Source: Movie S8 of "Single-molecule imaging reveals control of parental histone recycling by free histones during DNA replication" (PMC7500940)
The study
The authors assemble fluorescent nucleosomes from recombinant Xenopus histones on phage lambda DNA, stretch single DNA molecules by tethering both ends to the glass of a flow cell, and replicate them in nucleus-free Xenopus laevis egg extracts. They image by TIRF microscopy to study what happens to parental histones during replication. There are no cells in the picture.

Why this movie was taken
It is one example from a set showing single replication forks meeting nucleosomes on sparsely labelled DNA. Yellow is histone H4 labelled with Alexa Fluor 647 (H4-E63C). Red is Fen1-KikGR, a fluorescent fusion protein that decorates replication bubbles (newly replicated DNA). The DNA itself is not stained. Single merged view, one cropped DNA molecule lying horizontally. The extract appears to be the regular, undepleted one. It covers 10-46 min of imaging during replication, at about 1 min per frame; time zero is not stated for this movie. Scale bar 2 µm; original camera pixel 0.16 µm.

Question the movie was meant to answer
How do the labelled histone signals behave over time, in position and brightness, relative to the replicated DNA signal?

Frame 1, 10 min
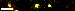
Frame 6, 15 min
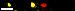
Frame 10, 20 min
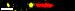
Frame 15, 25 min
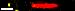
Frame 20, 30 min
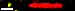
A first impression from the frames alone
The larger parental histone cluster travels about 1.1 µm over unreplicated territory, mostly before Fen1 touches it. Seen: the spacing between the larger and distant H4 foci falls from about 4.6 to 3.5 µm between 10 and 24 min. The larger focus always moves away from the bubble, and the motion begins around when Fen1 first appears. The distant and crop-edge foci move only about 0.1 µm net over this time, so field drift cannot explain it. Inference: slack DNA may redistribute as the bubble grows, the intervening DNA may compact (chromatin assembly or supercoiling ahead of the fork), or the nucleosomes may slide ahead of a helicase that leads the visible Fen1 edge. The smaller focus shifted the same way although it lay on the other side of the bubble, which favours motion of the DNA. The notes call this slack, but the movie does not exclude sliding followed by eviction.

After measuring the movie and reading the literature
Some histones shift before the fork arrives
On a DNA molecule fixed at both ends, a labelled histone cluster moved about a micrometre away from the growing replicated stretch, mostly before that stretch reached it, and about half of comparable histone spots in six movies did the same, which suggests, but does not prove, that the DNA under them moved.

Does a parental histone cluster move before the replication fork reaches it, and what moves it? Two tests that would settle the cause are missing: a DNA-fixed marker next to the histone, and histone positions without replication. The geminin control shows intensities only, and the HSS movies were not opened.

The movement is real. In S8 the large H4 focus travels 1.07 ± 0.03 µm left between 10 and 24 min, 0.76 µm of it in frames with Fen1 at least 0.83 µm away or undetected. Its spacing to the distant focus falls from 4.56 to 3.58 µm, while that focus moves 0.14 µm, so drift is not the main cause. A faint Fen1 patch lies within 2 px of it at 12 min, so brief early contact is not excluded.

A pushed histone should keep a constant distance from its fork. Here the gap is 1.4 µm at 15 min and closes until the focus vanishes. In the first minutes the small focus, on the other side of the incipient bubble, shifts the same way, that is, toward the bubble. This fits movement of the DNA, but it also shows that outward motion is not universal, and it starts before the bubble measurably grows.

Applying one rule to six movies, 6 of 11 foci in 4 movies (S8, S10, S11, S12) move outward by at least 0.4 µm with Fen1 at least 0.5 µm away; with a 0.83 µm gap, 5 of 9. None moves inward beyond 0.06 µm. The other 5 move 0.2 µm or less, including all eligible foci in S9 and S13. The strongest case is S12, 0.91 µm at gaps of several micrometres; in S11 a focus moves out, then back when a bubble grows on its far side. These are the authors' chosen examples, one molecule per movie, and foci on one molecule are not independent.

The best reading (about 70%) is that length is redistributed along the tethered DNA and the unreplicated arm shortens. Nucleosome deposition could take up the slack, as the supplement and Golfier et al. suggest for extract, but nothing here tests that. Helicase-led sliding and replication-independent creep remain possible.

Fig. 3A plots the slant but the paper calls the event eviction and draws a static histone; Fig. 4D and 4E show similar slants by eye. Figs S3-S6 do not quantify it. The practical point is modest: template displacement can reach the 0.48 µm used to score sliding. Whether it affected any score is untested.

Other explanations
1) Histone pushed by, or riding on, a helicase ahead of the visible Fen1 edge: about 12% as main cause in S8. For: L moves outward, may touch Fen1 at 12 min, and touches it at the end. Against: the gap is 1.4 µm at 15 min and then closes, whereas pushing predicts a constant gap; S moved the same way from the other side. Untested: CMG was not labelled. A sliding component in the last 2-3 frames is not excluded.
2) Replication-independent creep or compaction in extract: about 13% as main cause, and perhaps the early phase. For: motion starts as Fen1 is barely detected. Against: the S11 reversal follows a new bubble; Fig. 2 HSS kymograms look largely vertical by eye (not measured). Untested: non-replicating molecules in NPE.
3) Field drift: under 3%. D moved only 0.14 µm and fields were aligned by the authors. It may add about 0.1 µm.
4) Centroid shift from one side of an unresolved cluster fading: under 3%. L's summed signal stays at about 2100-3700 and its width at 0.9-1.8 px; weak test, because brightness is clipped.

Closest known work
Nearest opened: PMC7316503 (Golfier 2020, passages). On doubly tethered lambda DNA in Xenopus extract, nucleosome deposition quickly takes up slack, and loops are displaced as one side runs out of slack. Same mechanics; no replication and no histone tracking. Left as new: measured displacement of histones on unreplicated DNA ahead of a replication bubble, in 6 of 11 foci.
PMC7500940 (source; main sections, Methods end and supplement passages opened): same data; plots the slant, reports sliding only from encounter onward.
PMC10041109 (opened, passages): interphase extract compacts single DNA by about 60%; no replication.
PMC7615807 (opened, passages): cohesin pushed by the replisome, and cohesin carried by collapsing sister DNA; other protein and stage.
PMC8056035 (review, opened, passages): four histone outcomes and slack removal by nucleosomes; no pre-contact motion in the passages read.
PMC8961423 (not opened, search abstract): RNA polymerase pushes MCM, with nucleosomes ejected or displaced.

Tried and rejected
Field drift as main cause (D moved 0.14 µm). Steady pushing over most of the path (gap not constant). Crop-edge focus as fiducial (cut by frame). A 'repeats in 4 of 5 movies' count in my first draft was too generous: with one rule S9 shows nothing (0.01 ± 0.09 µm) and its other foci have too few clear frames. My draft also called both S13 foci static: that holds for frames 6-23 (0.05 ± 0.05 µm), but the focus at 30 shifted -0.20 ± 0.10 µm in frames 1-8, where the signal is saturated and bubbles were still growing, so S13 is not a clean negative control. Discarded tracks: S10 seeds 46/52/58 and S12 seed 62 (merged), S10 seed 71 (scale bar), S13 seed 14 (no error). Too few clear frames for the rule: S8 S, S9 17/48/64, S10 36, S12 19.

